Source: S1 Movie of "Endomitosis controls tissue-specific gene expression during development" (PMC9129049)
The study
The authors use C. elegans to ask how the way polyploid intestinal cells package their genome affects the tissue. They tag the kinetochore protein KNL-1 with an auxin-inducible degron (AID) and express TIR1 only in the intestine (Pges-1::TIR1), so that adding auxin removes KNL-1 from intestinal cells.

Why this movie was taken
It is the control for a matching film of auxin-treated animals. A living, immobilised first-stage (L1) larva of the Pges-1::TIR1; AID::knl-1 strain is filmed without auxin, so KNL-1 should be present, during a non-canonical intestinal cell cycle. Intestinal H2B-mCherry marks DNA (magenta); the grey signal is most likely the membrane marker GFP-PH, shown green in the paper's stills. Spinning disk confocal, 100x objective, single panel. The clock runs from 00:00 to 01:18 over 14 frames, about 6 units apart; its units are not printed, but hours:minutes is likely. In the paper's related stills, time counts from nuclear envelope breakdown. Scale bar 10 µm.

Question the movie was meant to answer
How do the DNA and the outline of an intestinal cell change over time during this cell cycle when KNL-1 is not depleted?

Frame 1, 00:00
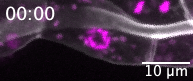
The intestine of this L1 larva is a tube of large epithelial cells, and one cell, lying against the gut lumen, is probably preparing to divide its nucleus. The presumed GFP-PH signal is strongest on the apical membranes lining the lumen, and fainter on the lateral walls between neighbours and the basal surface. In wild-type worms, many intestinal cells pass through mitosis without cytokinesis late in L1 and become binucleate; later cycles copy DNA without nuclear division. KNL-1 is a kinetochore scaffold that helps couple chromosomes to spindle microtubules. Without auxin it should be present, so this film tests whether sister chromatids separate into two nuclei while the cell stays whole.

The cell below the lumen has a single nucleus, with H2B-mCherry in a clumpy ring about 5 µm across around a dark centre. This fits chromatin condensing in prophase around the nucleolus, although late interphase or an end-on ring of chromosomes is possible. The cell across the lumen seems further ahead: two compact, facing H2B masses about 5 µm apart, with no membrane visible between them, suggest anaphase or telophase. The faint extranuclear spots are probably autofluorescent gut granules.

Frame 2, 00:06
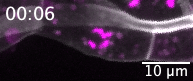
The cell below the lumen has probably entered prometaphase: its H2B ring has broken into a few bright, compact bars spread over the same ~5 µm area, as expected if condensed chromosomes are released by nuclear envelope breakdown and spindle microtubules begin to capture them. The envelope and spindle are unlabelled, so both are inferred. The bars form no single plate, which argues against metaphase. The change also supports the earlier prophase reading over late interphase.

Across the lumen, the neighbour is carrying its two chromatin masses further apart, from about 5 to nearly 8 µm, while both stay compact. That is anaphase movement, probably including spindle elongation, so sister chromatids have separated there, consistent with working kinetochores. No membrane has appeared between the masses, although this cell is cut off by the frame edge. About 2.4 µm in six minutes is plausible for anaphase; in six seconds it would be very fast, which favours hours:minutes.

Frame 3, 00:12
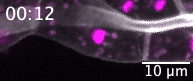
The cell below the lumen has gathered its chromosomes into one tight group, most likely completing congression and reaching or nearing metaphase. The separate bars, spread over about 5 µm, have become a single dense H2B-mCherry mass about 3 µm across. Spindle microtubules probably pulled and pushed the chromosomes together through their kinetochores; *C. elegans* chromosomes are holocentric, so KNL-1 can act along their length. The mass is rounded rather than a thin bar, so it may be a plate seen obliquely or one still tightening. Clustering alone does not prove bipolar attachment; clean separation next would. The basal outline stays smooth, without a furrow.

Across the lumen, the neighbour's two masses have stopped moving apart and now lie about 6.7 µm from each other, slightly closer than before. Anaphase movement has probably ended, with the small approach reflecting spindle relaxation or a tilt in the focal plane. Both masses remain compact, and still no membrane is visible between them.

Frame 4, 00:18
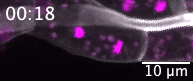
The cell below the lumen has gone through anaphase within this interval: its single chromosome mass has become two compact H2B-mCherry masses about 8.6 µm apart, lying on either side of where the chromosomes had gathered. Such an even split with no visible bridge or lagging chromatin between the masses indicates bipolar attachment, as expected with KNL-1 present, and supports the metaphase reading at 00:12. If the units are minutes, the masses separated at 1.4 µm/min or faster. Spindle elongation probably contributed, along an axis running roughly lengthwise in the gut.

No furrow or new membrane lies between the masses, consistent with mitosis without cytokinesis, though it is still early. The lateral wall now bows toward the next cell, perhaps from cortical tension or pressure, or a changed focal plane.

Across the lumen, the neighbour's masses remain about 6.7 µm apart; one is fainter and more diffuse, from early decondensation or defocus.

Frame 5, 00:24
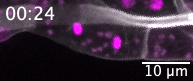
The cell below the lumen has finished its fast chromosome movement and is probably in late anaphase or early telophase. Its two H2B-mCherry masses remain about 8.7 µm apart, essentially the same as at 00:18, so nearly all the separation took place in the previous interval. Both are now smoother, compact ovals of similar size, as expected if each chromatid set is packing together before its nuclear envelope reforms. No chromatin trails between them, further supporting clean segregation.

A faint focus of the presumed membrane marker, with fine processes, has sharpened about 2 µm poleward of the mass nearer the lateral wall. It carries almost no H2B or granule signal, so it is probably membrane gathered around a spindle pole.

Cytokinesis has still not begun visibly: neither the apical nor the basal membrane pinches in between the masses. The lateral wall has straightened, so its earlier bow was temporary, perhaps from passing mitotic pressure or a focal shift as the gut moved slightly.

Across the lumen, both of the neighbour's masses now look broader and softer-edged, favouring decondensation into daughter nuclei, and they lie somewhat closer together, though the frame edge cuts them off.

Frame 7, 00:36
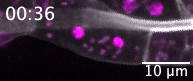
The cell below the lumen is probably in telophase, rebuilding two nuclei inside one undivided cell. Its H2B-mCherry masses have changed from ovals lying across the division axis to rounder bodies, as expected when chromatids are enclosed by new envelopes, although decondensation is still slight. They lie about 8.5 µm apart; a dip to 7.9 µm at 00:30 reversed at once, so it was probably a tilt or shift of the gut. No trailing chromatin, furrow or new membrane appears between them, strengthening the case for clean segregation without cytokinesis.

Across the lumen, the neighbour is ahead: its masses are broader, dimmer and mottled, so its chromatin is clearly decondensing into two daughter nuclei.

Beyond the lateral wall, the next cell is probably in mitosis too. Its bright, compact chromatin, whose edge already showed at 00:12, came further into view at 00:30 while the wall stayed put, capped by the grey marker on its near side. By 00:36 it has mostly left view, and a star-like focus of the marker with fine processes lies beside it. This is probably membrane gathered at a spindle pole, since similar stars flank the chromatin in the matching auxin film. The fainter focus in the first cell is no longer evident.

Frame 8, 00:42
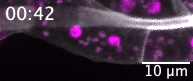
The first cell is still in telophase and is only beginning to loosen its chromatin, with both sets of chromosomes still inside one cell. Its two H2B-mCherry masses are rounder, perhaps slightly larger (about 2.5 µm), with faintly lumpy edges, as expected if new envelopes have formed and the nuclei are starting to swell. They lie about 8.3 µm apart, a change too small to count as movement. Both stay similar in size with no chromatin between them, and still no furrow or partition has appeared, about 24 units after separation was first seen.

Across the lumen, the neighbour's nuclei remain broader and dimmer, a preview of where this cell should go.

In the next cell, the star-like focus has gone while the chromatin mass beside it remains at the frame edge. That suits a short-lived spindle-pole structure dispersing at mitotic exit, but a focal shift could also hide it. The whole gut has slid slightly, which accounts for more of that mass being in view.

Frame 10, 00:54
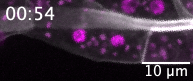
The first cell is probably in late telophase, turning its two chromosome sets into round nuclei within shared cytoplasm. Each H2B-mCherry body has grown slightly, to roughly 2.7 µm, and its formerly solid signal is now mottled with dark gaps, as expected when chromatin loosens and the new nuclei import proteins and swell. The dark gaps may include nucleoli starting to reform, but neither nucleoli nor envelopes are labelled.

The nuclei lie about 8 µm apart, scarcely closer, and one has moved slightly away from the lumen, so they now line up more nearly along the gut. This could be settling after spindle disassembly or a small tilt of the gut. The cell remains undivided some 36 units after separation was first seen, with no chromatin bridge, furrow or partition, making delayed cytokinesis increasingly unlikely.

Across the lumen, the neighbour's nuclei are rounder, about 3 µm wide, dimmer and more mottled, so they remain ahead. The next cell's chromatin has slipped out of view and cannot be staged.

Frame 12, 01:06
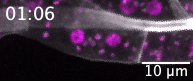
The first cell is passing from telophase into early interphase, unpacking its two chromosome sets as they swell into nuclei inside one shared cytoplasm. Each nucleus has grown from about 2.7 to 3 µm, and its H2B-mCherry signal is dimmer and more mottled, as expected when much the same amount of histone spreads through a larger volume. The nucleus nearer the lumen now has a dark centre inside a ring of chromatin, probably a reforming nucleolus, while the other remains more evenly filled.

The nuclei lie about 7.5 µm apart, roughly 0.5 µm closer, with the change early in the interval and none after. Relaxation after spindle disassembly or a slight tilt could explain this. Still no furrow, partition or chromatin bridge appears, 48 units after separation, so the cell is by now effectively binucleate.

Across the lumen, the neighbour's nuclei are larger still, about 3.2 µm, and paler, so the lag between the cells persists.

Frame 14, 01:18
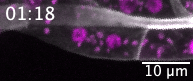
The first cell ends the film as a binucleate cell in early interphase, with its two nuclei still maturing slowly. Both stay close to 3 µm across with mottled H2B-mCherry, and the one nearer the lumen now shows a clearer chromatin ring around a dark centre, which strengthens the case for a reforming nucleolus. They are smaller than the ~5 µm parent nucleus. Halving its volume would give nuclei of about 4 µm, so more swelling probably lies ahead.

The nuclei lie about 7.3 µm apart, a drift too small to tell from tilt. Sixty units after separation, no furrow, partition or bridge has appeared, so this cell has segregated its DNA into two similar nuclei while its outline stayed whole, as expected with KNL-1 present. A single plane cannot exclude small chromosome losses, and KNL-1's role needs the auxin film.

Across the lumen, the neighbour's nuclei remain larger and paler. The next cell's bright chromatin has re-entered at the frame edge, too cropped to stage.

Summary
The L1 intestine is an epithelial tube in which one cell lengthwise along the gut passed through mitosis without dividing its cytoplasm. At 00:00 its H2B-mCherry formed a ~5 µm ring, probably prophase chromatin around the nucleolus. By 00:06 it had resolved into compact bars, and at 00:12 into one tight mass, at or near metaphase. Between 00:12 and 00:18 the chromosomes split into two similar masses ~8.6 µm apart, presumably pulled by spindle microtubules through kinetochores, although neither is labelled. The masses then roughly held that spacing, rounded up by 00:36, and from about 00:42 to 01:18 swelled from ~2.5 to ~3 µm and became dimmer and mottled, as chromatin decondensed into two interphase nuclei. One acquired a dark centre, probably a reforming nucleolus. The apical, lateral and basal membranes stayed continuous, with no furrow between the nuclei. The neighbour across the lumen, already in anaphase at 00:00, followed the same course ahead of it.

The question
With KNL-1 not depleted, the DNA condenses, gathers, separates evenly into two masses and decondenses into two nuclei, while the cell outline stays whole. The movie answers this clearly for one cell: 00:00 to 00:12 show condensation and gathering, 00:18 shows separation with no visible bridge, and 00:36 to 01:18 show two nuclei forming without a furrow or partition. The neighbour supports it, but the frame edge crops it. The film answers only partly how accurate segregation is, since one plane could miss small chromosome losses. It cannot by itself show that KNL-1 is required, or confirm its normal level in this tagged strain. In the auxin film a cell's chromatin gathers but re-forms a single nucleus, in line with the reported failure of nuclear division without KNL-1 [PMC9132275]; protein level needs its own measurement.

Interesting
1. Neighbouring cells are out of step: the cell across the lumen was in anaphase at 00:00, the first cell only between 00:12 and 00:18. Mitotic entry may be timed cell by cell, or follow a pattern along the gut. The lag is certain; a pattern is a guess. Whole-gut imaging with a CDK activity sensor would test it.

2. The presumed membrane marker gathered beside chromatin: a faint focus lay poleward of one mass in the first cell at 00:24, and in the next cell a cap at 00:30 was followed by a star at 00:36, gone by 00:42. Membrane may gather at spindle poles and disperse at mitotic exit. Similar stars flank the chromatin in the auxin film and fade as its nucleus re-forms, so confidence is moderate; focus could still hide them. Labelled centrosomes, tubulin and ER in z-stacks would test this.

3. The daughter nuclei drifted from ~8.7 to just over 7 µm apart, with probable gut granules lying between them from 00:18. Spindle disassembly may let nuclei relax, with the cytoskeleton then setting their spacing. Confidence is moderate for the drift, since a brief dip at 00:30 shows that tilt or focus alone can shift the spacing by over 0.5 µm, and low for the cause. Three-dimensional tracking with acute microtubule or actin disruption after anaphase would test it.

